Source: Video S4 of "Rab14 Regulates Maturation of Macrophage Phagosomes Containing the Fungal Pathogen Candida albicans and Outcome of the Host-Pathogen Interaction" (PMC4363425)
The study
The authors film cultured mouse macrophages taking up live cells of the fungus Candida albicans, which can grow as yeast or as hyphae. They ask what the host trafficking GTPase Rab14 does on the phagosomes that hold the fungus, using tagged Rab14, inactive Rab14 variants and siRNA knockdown.

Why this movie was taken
It compares Rab14 with Rab7, a GTPase associated with late endosomes, in the same cell. RAW 264.7 macrophages were co-transfected with eGFP-Rab14 (wild type) and tRFP-Rab7 and given live C. albicans, about three per macrophage, at 37°C. Not every macrophage need express the constructs. Four panels: top left, orange-red fluorescence (tRFP-Rab7, judged from the colour); top right, green fluorescence (eGFP-Rab14); bottom left, differential interference contrast; bottom right, merge. The methods give one image per minute for up to 6 h; no clock or scale bar is printed, and the file appears to repeat frames, so the exact time span is unknown.

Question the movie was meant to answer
Do Rab14 and Rab7 appear on phagosomes containing C. albicans, and if so, when and for how long is each there?

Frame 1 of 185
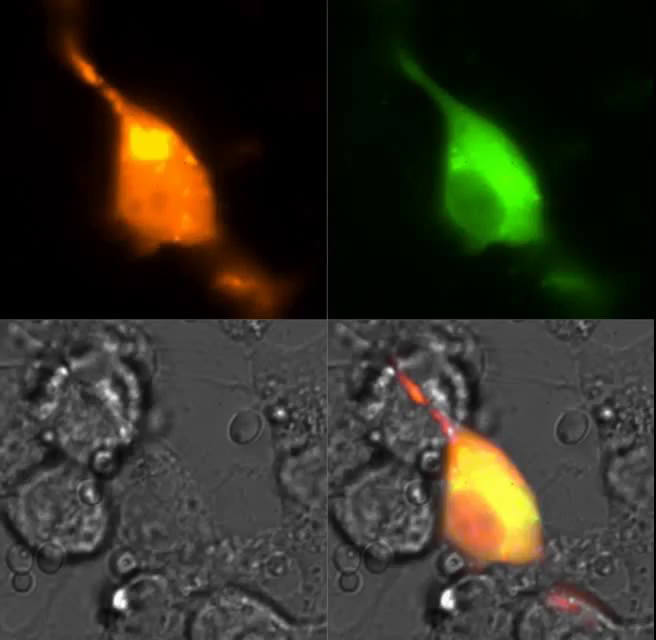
Macrophages engulf *C. albicans* in a plasma-membrane cup that seals into a phagosome, which then matures by exchanging membrane with endosomes and finally lysosomes. Rab GTPases direct this traffic: in their GTP-bound form they sit on membranes and recruit effectors, and after GTP hydrolysis they can be extracted to the cytosol. Rab7 is known to mark late endosomes and promote lysosome fusion, while Rab14 works between the Golgi and early endosomes. Filming both in one cell tests whether each reaches the fungal phagosome, in what order, and for how long.

One spindle-shaped macrophage strongly expresses both constructs. Its eGFP-Rab14 fills the cytoplasm and is dimmer over the oval nucleus, with a few bright puncta, so much of it is probably cytosolic, perhaps because of overexpression. Its tRFP-Rab7 concentrates in a compact patch and scattered puncta, probably clustered late endosomes and lysosomes, over a diffuse signal that also covers the nucleus, possibly some free tRFP.

The fungus is still mostly yeast: an oval cell lies free across the gap and a budding group touches an untransfected neighbour. A smaller, round, refractile body, probably a yeast, already touches the transfected macrophage's own edge beside the nucleus. Neither Rab outlines it or any yeast-sized compartment, so this macrophage shows no labelled phagosome yet.

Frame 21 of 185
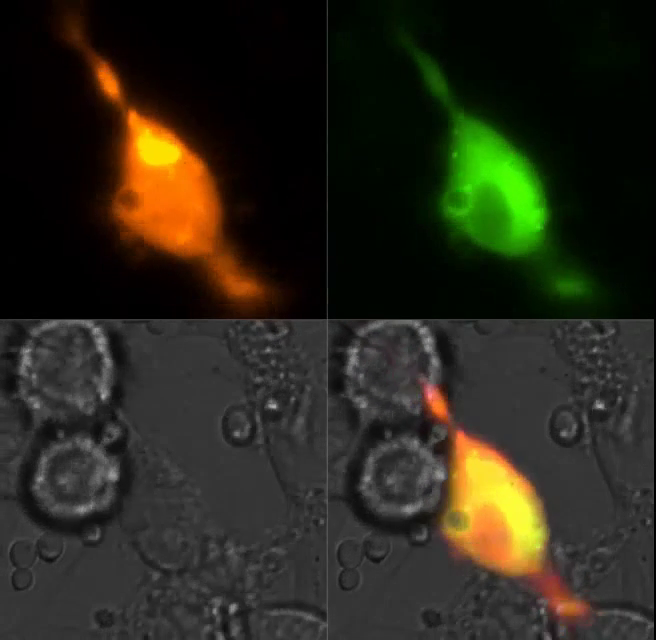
The macrophage has very probably engulfed the yeast-sized body that was touching its edge, and eGFP-Rab14 now rims the new phagosome. The body shifts inward under the ruffling margin, the cytoplasm opens a notch there (frame 7), and in the next image a rounded lumen lies at the same spot (frame 9). DIC then shows a wall-like outline of about yeast size in the lumen (frames 15–17), which makes a purely fluid macropinosome unlikely, though the body is too faint for certainty.

Rab14 marks only part of the border when the lumen first appears, as a few spots beside it. It forms a full ring by the next image (frame 11) and keeps it to the current frame. Recruitment therefore comes within about one image of closure, roughly a minute at the stated rate, perhaps from early endosomes or the cytosolic pool.

In the tRFP-Rab7 signal, the vacuole is a dark hole without a rim clearly above the diffuse background, while Rab7 stays concentrated in its compact patch. The same cytoplasm carries both signals, so a rim in only one is real Rab14 enrichment rather than displaced cytoplasm. This fits an early compartment that late endosomes have not yet joined. The neighbouring yeast group remains outside.

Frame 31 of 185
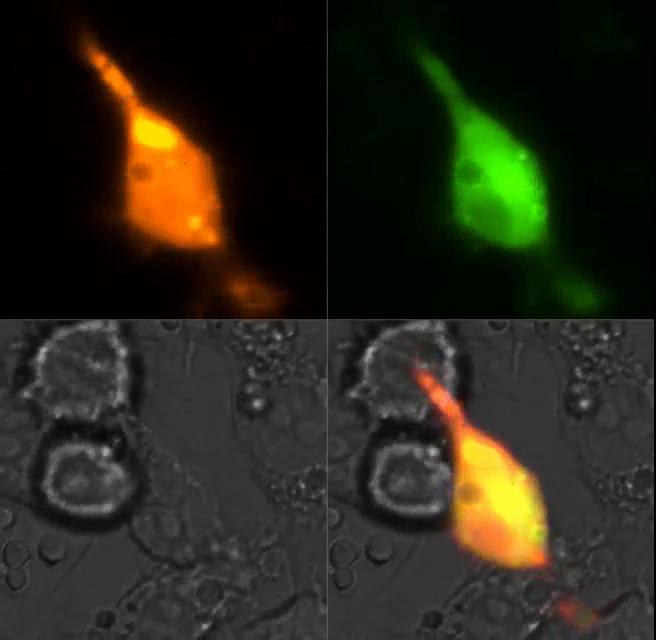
The macrophage moves its new phagosome inward, and Rab14 leaves the membrane. The phagosome travels from the cell edge past the nucleus toward the Rab7-rich patch, probably carried by dynein along microtubules, as is known for maturing phagosomes. Its eGFP-Rab14 rim is still visible early in the move, breaks into a partial border with spots, then weakens until mainly a dark lumen remains. The rim has lasted about eight distinct images, roughly eight minutes at the stated rate. This suggests a brief Rab14 stage, ended by GTP hydrolysis and extraction or by membrane recycling, though the thicker, brighter cytoplasm could hide a faint rim.

Rab7 has not visibly replaced it: the phagosome remains a hole in the tRFP-Rab7 signal, so no clear handover is seen. Its size hardly changes, as expected around a yeast that is not yet forming a hypha.

At the opposite cell margin, Rab14 forms a second, smaller ring in the current frame, with no yeast-like body and no Rab7 ring. This is perhaps a macropinosome or an enlarged early endosome. The trailing process becomes narrow and dim near the body but stays connected. Rab7 puncta appear near its base, perhaps late endosomes drawn in or moving into focus.

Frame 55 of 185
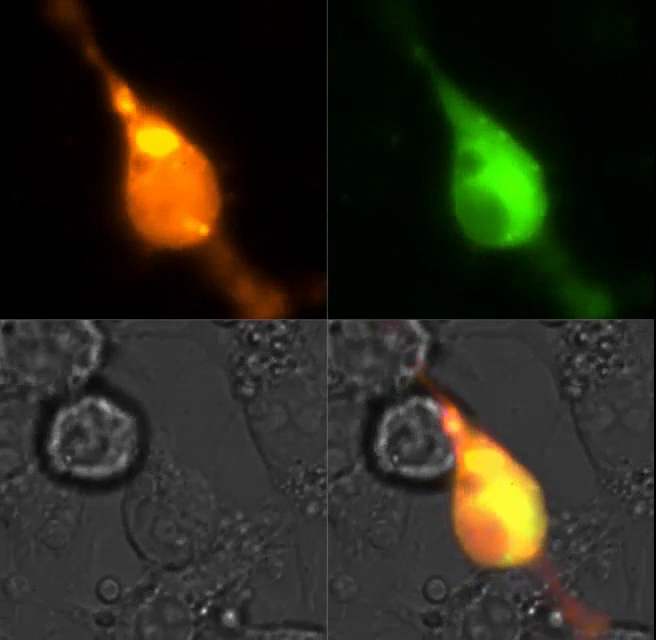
The phagosome has settled between the nucleus and the compact Rab7 patch, and neither Rab clearly rims it. Its lumen still excludes eGFP-Rab14, so the compartment persists after its Rab14 stage. In the tRFP-Rab7 signal the hole becomes less distinct but gains no ring. Overlying cytoplasm could explain that, so it isn't evidence of late-endosome fusion. Lying close to the patch, the phagosome is well placed to fuse, but proximity alone does not show Rab7 recruitment.

Rab7-positive organelles are still mobile: puncta spread along the process next to the patch, then gather at its base, probably by two-way microtubule transport. That process becomes longer and thinner, while the body changes from angular to a smoother teardrop. The opposite process fills again with both signals, so its narrowing was temporary and not a rear retraction.

Nearby free yeast shift and mostly leave view, and none is seen entering this macrophage.

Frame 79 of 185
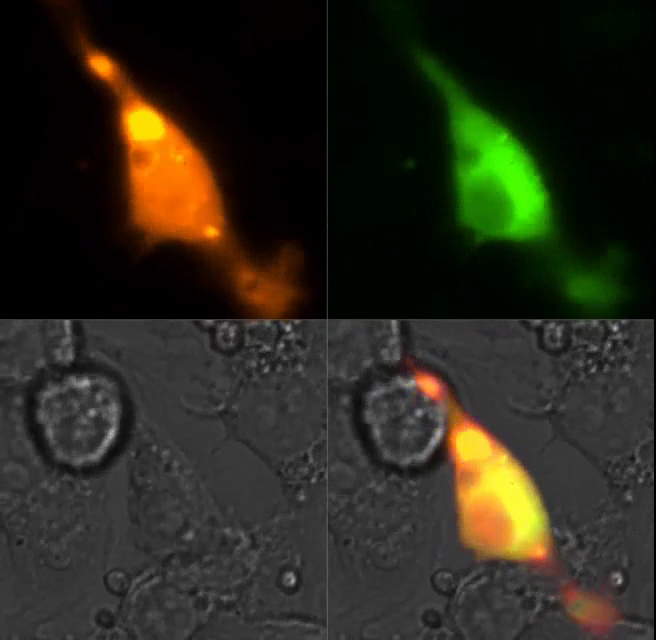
The macrophage now appears to reach for a new target: the far end of the process opposite the Rab7 patch abruptly spreads into a ruffled lobe, probably by actin-driven protrusion. The lobe extends to a round, yeast-sized body that had settled beside the process shortly before. This may be the start of a phagocytic cup, but overlap or chance ruffling remains possible. Both Rabs fill the lobe diffusely and neither outlines the body, so closure and recruitment are not shown.

The older vacuole stays between the nucleus and the Rab7 patch, still without a clear rim of either Rab. Its hole in the tRFP-Rab7 signal is distinct again, so the earlier fading was probably overlying cytoplasm or focus rather than maturation.

Meanwhile a Rab7-positive cluster moves outward along the thin process and separates from the main patch, probably late endosomes carried by kinesin. The main patch holds together, and the cell body becomes angular again.

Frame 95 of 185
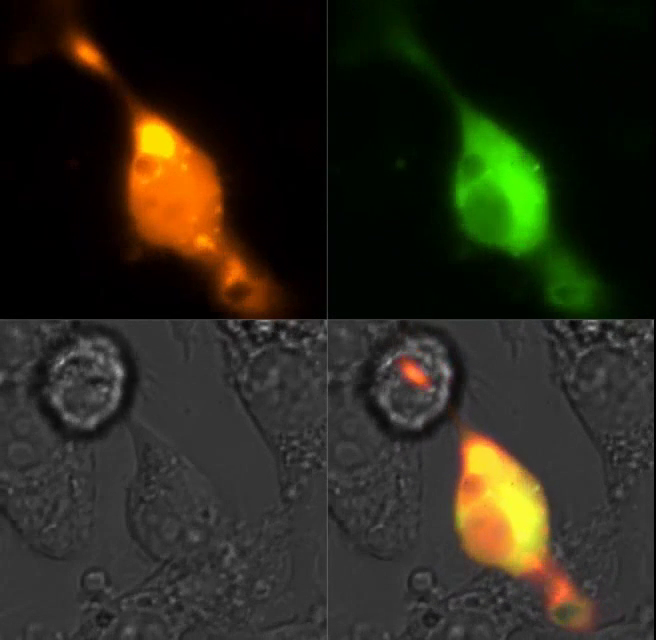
The macrophage has closed its ruffled lobe into a second vacuole, which confirms the earlier reading of a phagocytic cup. Two arms reach around the yeast-sized body, which is drawn inward image by image until it sits between them (frame 87). In the next image the arms have merged around a rounded lumen along the same path (frame 89). The lobe then becomes more compact. DIC no longer resolves the body among the neighbouring cells afterwards, so uptake of the yeast is very likely but its presence inside is not yet shown.

eGFP-Rab14 outlines the lumen as soon as it looks closed and still does, repeating the early recruitment seen at the first phagosome. The diffuse tRFP-Rab7 in the same thin cytoplasm forms no complete ring, so cytoplasm pressed around the cargo does not explain the Rab14 rim well. Rab7-positive organelles enter the process and gather on the vacuole's cell-body side, probably late endosomes approaching before any clear fusion.

The older phagosome now has a partial Rab7-bright arc with puncta on its nuclear side, about half an hour after it formed at the stated rate. This hints at late-endosome docking or slow Rab7 acquisition, although neighbouring organelles could produce it.

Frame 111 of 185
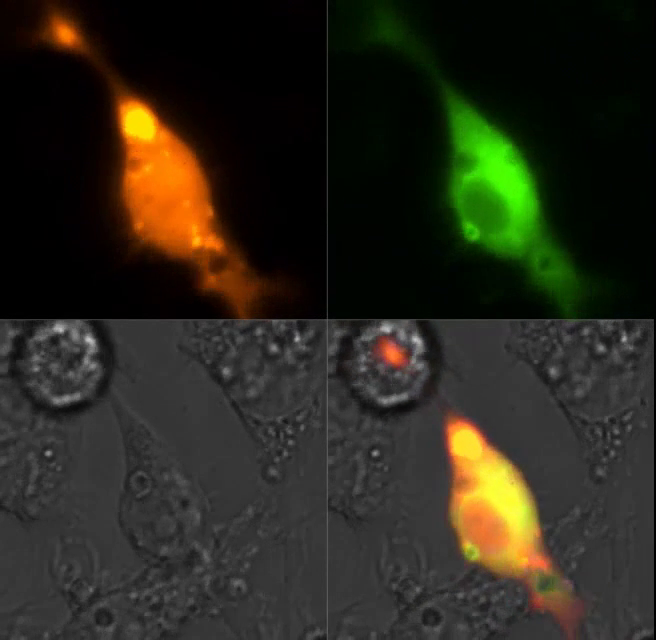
The macrophage draws its second phagosome toward the nucleus, probably along microtubules, and repeats the inward movement of the first. The eGFP-Rab14 rim persists around the dark lumen during the move, although it looks faint in the thin process. Rab7-bright organelles change position around it and then cluster mainly on its nuclear side; they still form no continuous ring, which suggests contact or docking rather than shown fusion.

At the cell margin beside the nucleus, Rab14 first gathers in bright spots that resolve into a small, strong ring, with no matching Rab7 ring. Fine protrusions form nearby and no yeast is evident there, so this may be a macropinosome or enlarged early endosome, like the small ring seen earlier at the opposite margin. Rab14 recruitment is then probably not specific to fungal cargo.

DIC now shows a clear wall-like body in the older phagosome, about as large as the free small yeasts, which supports ingested yeast. A refractile vacuole edge could add to the outline. Its partial Rab7 arc has not become a ring.

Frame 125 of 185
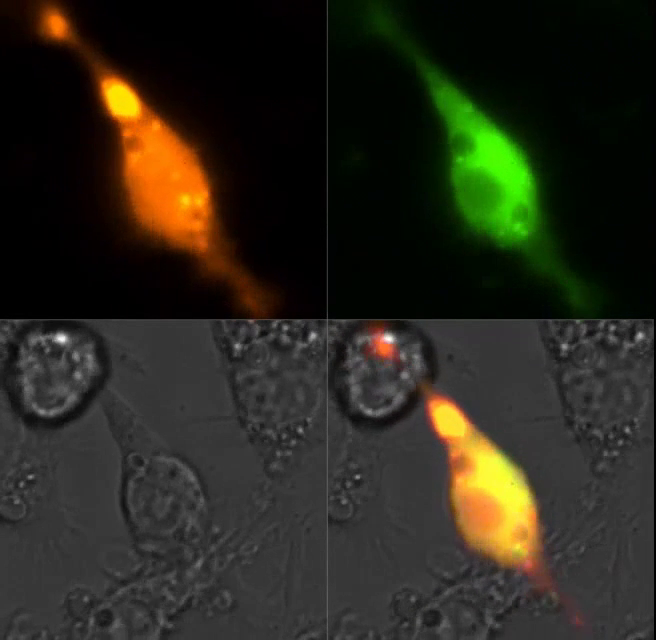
The macrophage brings its second phagosome out of the process and into the cell body beside the nucleus, and the process narrows behind it. Microtubule transport probably contributes, perhaps helped by retraction of the process.

eGFP-Rab14 is strongest on this membrane during entry (frames 117–119), about 12 distinct images after closure, which is already longer than the first phagosome kept its ring. The rim then breaks up, and by the current frame only part remains as bright puncta gather beside it. Early endosomes may be adding Rab14 as the phagosome meets them in the cell body, before it is extracted or recycled. Rab7-bright organelles accompany the phagosome and come to flank it, but remain separate spots without forming a continuous ring. This fits late endosomes docking beside a compartment that still carries Rab14, although crowding could also place them there.

The small Rab14-positive compartment at the cell margin shrinks to a bright spot, briefly shows a weak ring, then disappears. It may have lost Rab14, fused or left focus.

The older phagosome keeps its wall-like outline and dark lumen, with nearby Rab7 puncta but still no ring.

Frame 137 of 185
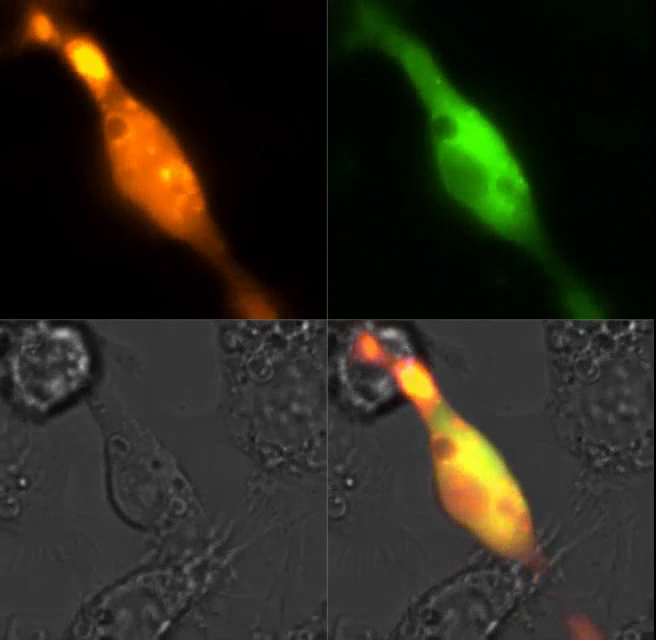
The macrophage appears to be moving its older vacuole into a Rab7 stage well after Rab14 left. The tRFP-Rab7 signal now traces a thin, nearly complete rim around the lumen, including its outer side at the cell margin, where eGFP-Rab14 shows no matching edge. Cytoplasm alone should outline it in both signals, so slow Rab7 acquisition from docked late endosomes is likely, though closely packed organelles could still mimic a ring.

The second vacuole moves deeper alongside the nucleus and loses its clear Rab14 rim, and the nearby bright Rab14 puncta fade too. Rab14 is probably being extracted or recycled, as at the first vacuole. Rab7 spots remain beside it with at most a partial arc. DIC now resolves a round outline there, consistent with yeast or simply the vacuole's edge.

As the cell body narrows, the main Rab7 patch shifts outward into its process, leaving a Rab7-poor gap. The older vacuole stays behind, so its rim does not depend on lying against that patch.

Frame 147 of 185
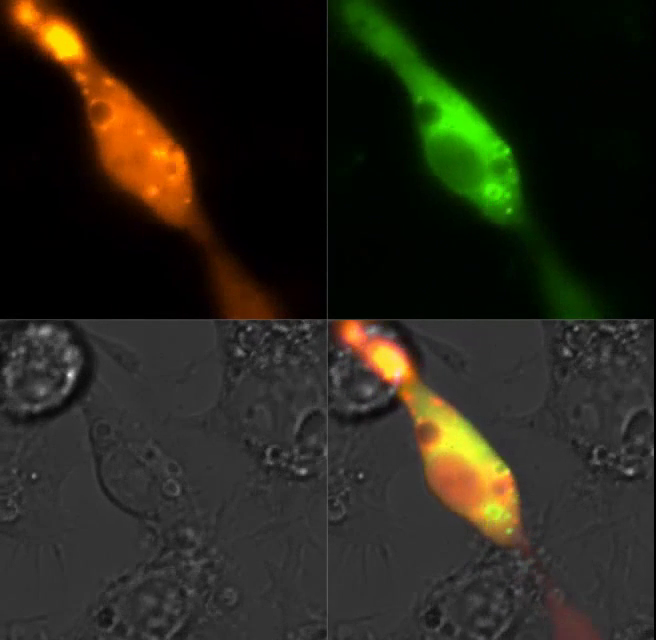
The macrophage starts another round of Rab14 recruitment at the nuclear end near the trailing process, while its two older vacuoles stay largely clear of Rab14. A diffuse eGFP-Rab14 brightening there sharpens into a patch, then resolves into a small, strong ring with puncta around it. Rab7 forms no matching ring, only a spot beside it. DIC shows no wall-like body inside, so this is probably a macropinosome or early endosomes fusing, again suggesting that Rab14 recruitment does not require fungal cargo.

More Rab14 puncta gather along the bulging margin beside the second vacuole, around a smaller dark lumen. The second vacuole itself regains no continuous Rab14 rim. Rab7-bright organelles crowd it and now form a broader partial arc, consistent with late-endosome docking, though crowding could mimic this.

The older vacuole keeps its thin Rab7 rim without a Rab14 counterpart, supporting a lasting later stage. Rab7 puncta now string between it and the displaced main patch, perhaps late endosomes moving along the process.

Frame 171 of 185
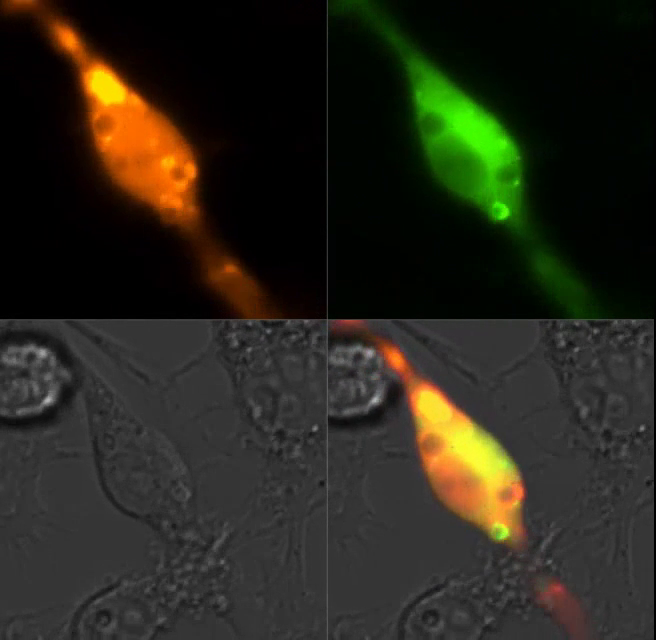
The macrophage crowds Rab7-bright organelles around its second phagosome, but docking explains this better than a shared Rab7 membrane. Organelles that had flanked the lumen now make a lumpy, interrupted border, with separate blobs on its nuclear side, outer side and toward the process. eGFP-Rab14 leaves a dark hole there with only a spot or two at its outer side. The outer blob appears within the last image or two, so the arrangement may be brief.

The small Rab14 compartment keeps or repeatedly regains its label: it blurs, fills in as a disc, and ends as a strong ring at the cell margin near the trailing process. It is probably the same compartment, with focus affecting its appearance. Rab7 spots touch or overlap part of it at first and later gather on its nuclear side, but no matching Rab7 ring forms. Late endosomes may therefore contact this compartment too while it still carries Rab14.

The main Rab7 patch returns to the cell body and comes to lie close to the older phagosome, probably by dynein transport and drawing-in of the process. That phagosome persists without Rab14. Its Rab7 border is now patchy, brightest as spots on the margin and nuclear sides, with no visible fusion with the patch.

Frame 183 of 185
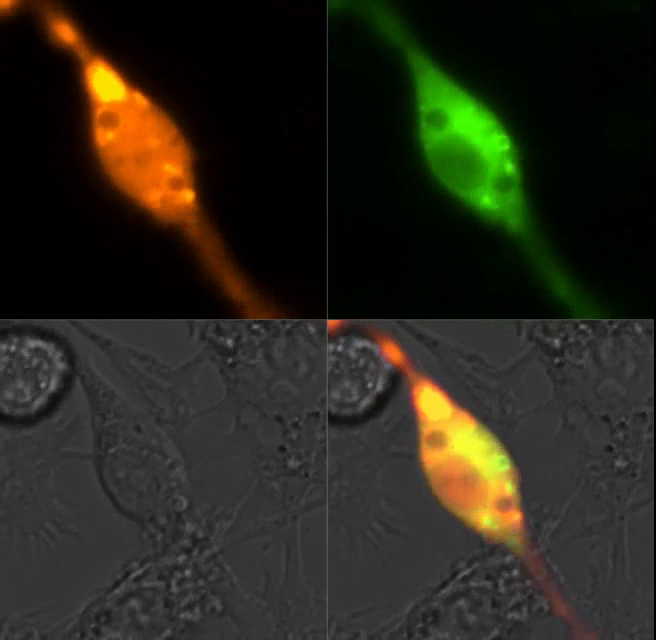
The macrophage ends the small Rab14 compartment's ring stage and starts another at a different site, while its two phagosomes stay free of a Rab14 rim. The strong ring near the trailing process first contracts to a bright spot, then gives way to scattered puncta. This fits shrinkage or breakup into recycling carriers, or fusion with neighbouring endosomes, though a focus shift could contribute. At the bulging margin beyond the second phagosome, Rab14 spots now curl around a new, small dark lumen that also excludes Rab7. Early endosomal traffic, or another macropinosome, probably continues there.

The second phagosome loses the outer blob of its Rab7 border early, leaving organelles mainly on its nuclear side and a bright spot toward the process. Such quick rearrangement supports mobile, docked late endosomes rather than stable recruitment.

The older phagosome remains beside the main Rab7 patch as a distinct lumen, with at most a faint rim, a Rab7 spot on its nuclear side and no visible fusion. The trailing process loses its swelling and becomes evenly slender, probably as cytoplasm redistributes.

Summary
Macrophages enclose material in plasma-membrane cups, then mature the sealed vacuoles by exchanging membrane with endosomes. Rab14 is known from Golgi and early endosomal traffic, while Rab7 promotes late endosome and lysosome fusion. One macrophage expressing both formed two large vacuoles, each at the spot where a yeast-sized body had met its edge. The file holds 76 distinct images, about 75 min if one was taken per minute; minutes below rest on that rate.

The first vacuole appeared at frame 9 (about 3 min), had a full Rab14 ring one image later and lost it by about frame 31. It moved inward and persisted beside the main Rab7 patch, with a partial Rab7 arc by frames 83–95, a thin rim strongest at frames 137–147, and at most a faint rim by frame 183. The second closed from a ruffled lobe at frame 89 (about 36 min). Its Rab14 rim was strongest at frames 117–119, partial at frame 125 and gone by frame 137. Rab7-bright organelles clustered around it, nearly enclosed it at frame 171, then opened again. Neither lumen visibly collapsed or fused with the main Rab7 patch.

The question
Yes for Rab14, partly for Rab7. Rab14 rimmed both vacuoles within about a minute of closure and stayed roughly 8 min on the first and 15 min on the second. Rab7 formed no ring then. On the first vacuole it came about 30 min after closure as an arc, and was clearest at about 53–57 min; on the second, followed for 39 min, there were probably only docked organelles. This supports Rab14 before Rab7, but not a direct handover or a firm Rab7 duration. In other work on the same macrophage line, Rab7 reached phagosomes holding wild-type *C. albicans* yeast 10–65 min after uptake, 27 min on average, and stayed in the example shown (PMC4324242), so the first vacuole's delay is within range. Cargo is very probably yeast: each body entered the cup, and DIC later outlines a yeast-sized body in each vacuole. Bright cytoplasm limits Rab7 onset, and this is one cell.

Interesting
1. Small compartments without visible yeast acquired Rab14 rings at several sites (frames 31–33, 107–117, 143–173 and 177–183), so Rab14 may serve macropinosomes or early endosomes generally. I am confident of the rings, less so of their identity. Fluid-phase dextran, an EEA1 marker and labelled yeast would distinguish these.

2. The first vacuole showed neither Rab clearly for about 22 min or more (about frames 31–83), and Rab7 organelles later flanked the second without a stable ring. Another early Rab may fill the gap, docking may precede slow fusion, or overexpression may hide weak recruitment. Rab5 alone seems too brief, at about 2 min in the work cited. My confidence is moderate. Confocal imaging of endogenously tagged Rabs, with lysosome-loaded dextran and a pH sensor, would test fusion and acidification.

3. Both lumens stayed compact, with no visible hypha stretching them for about 70 and 40 min. The cargo could be non-germinating yeast, or the time span could be too short. My confidence in either explanation is low. Fluorescent *C. albicans*, a yeast-locked mutant and longer time-stamped recordings would separate these and show whether growth alters Rab timing.

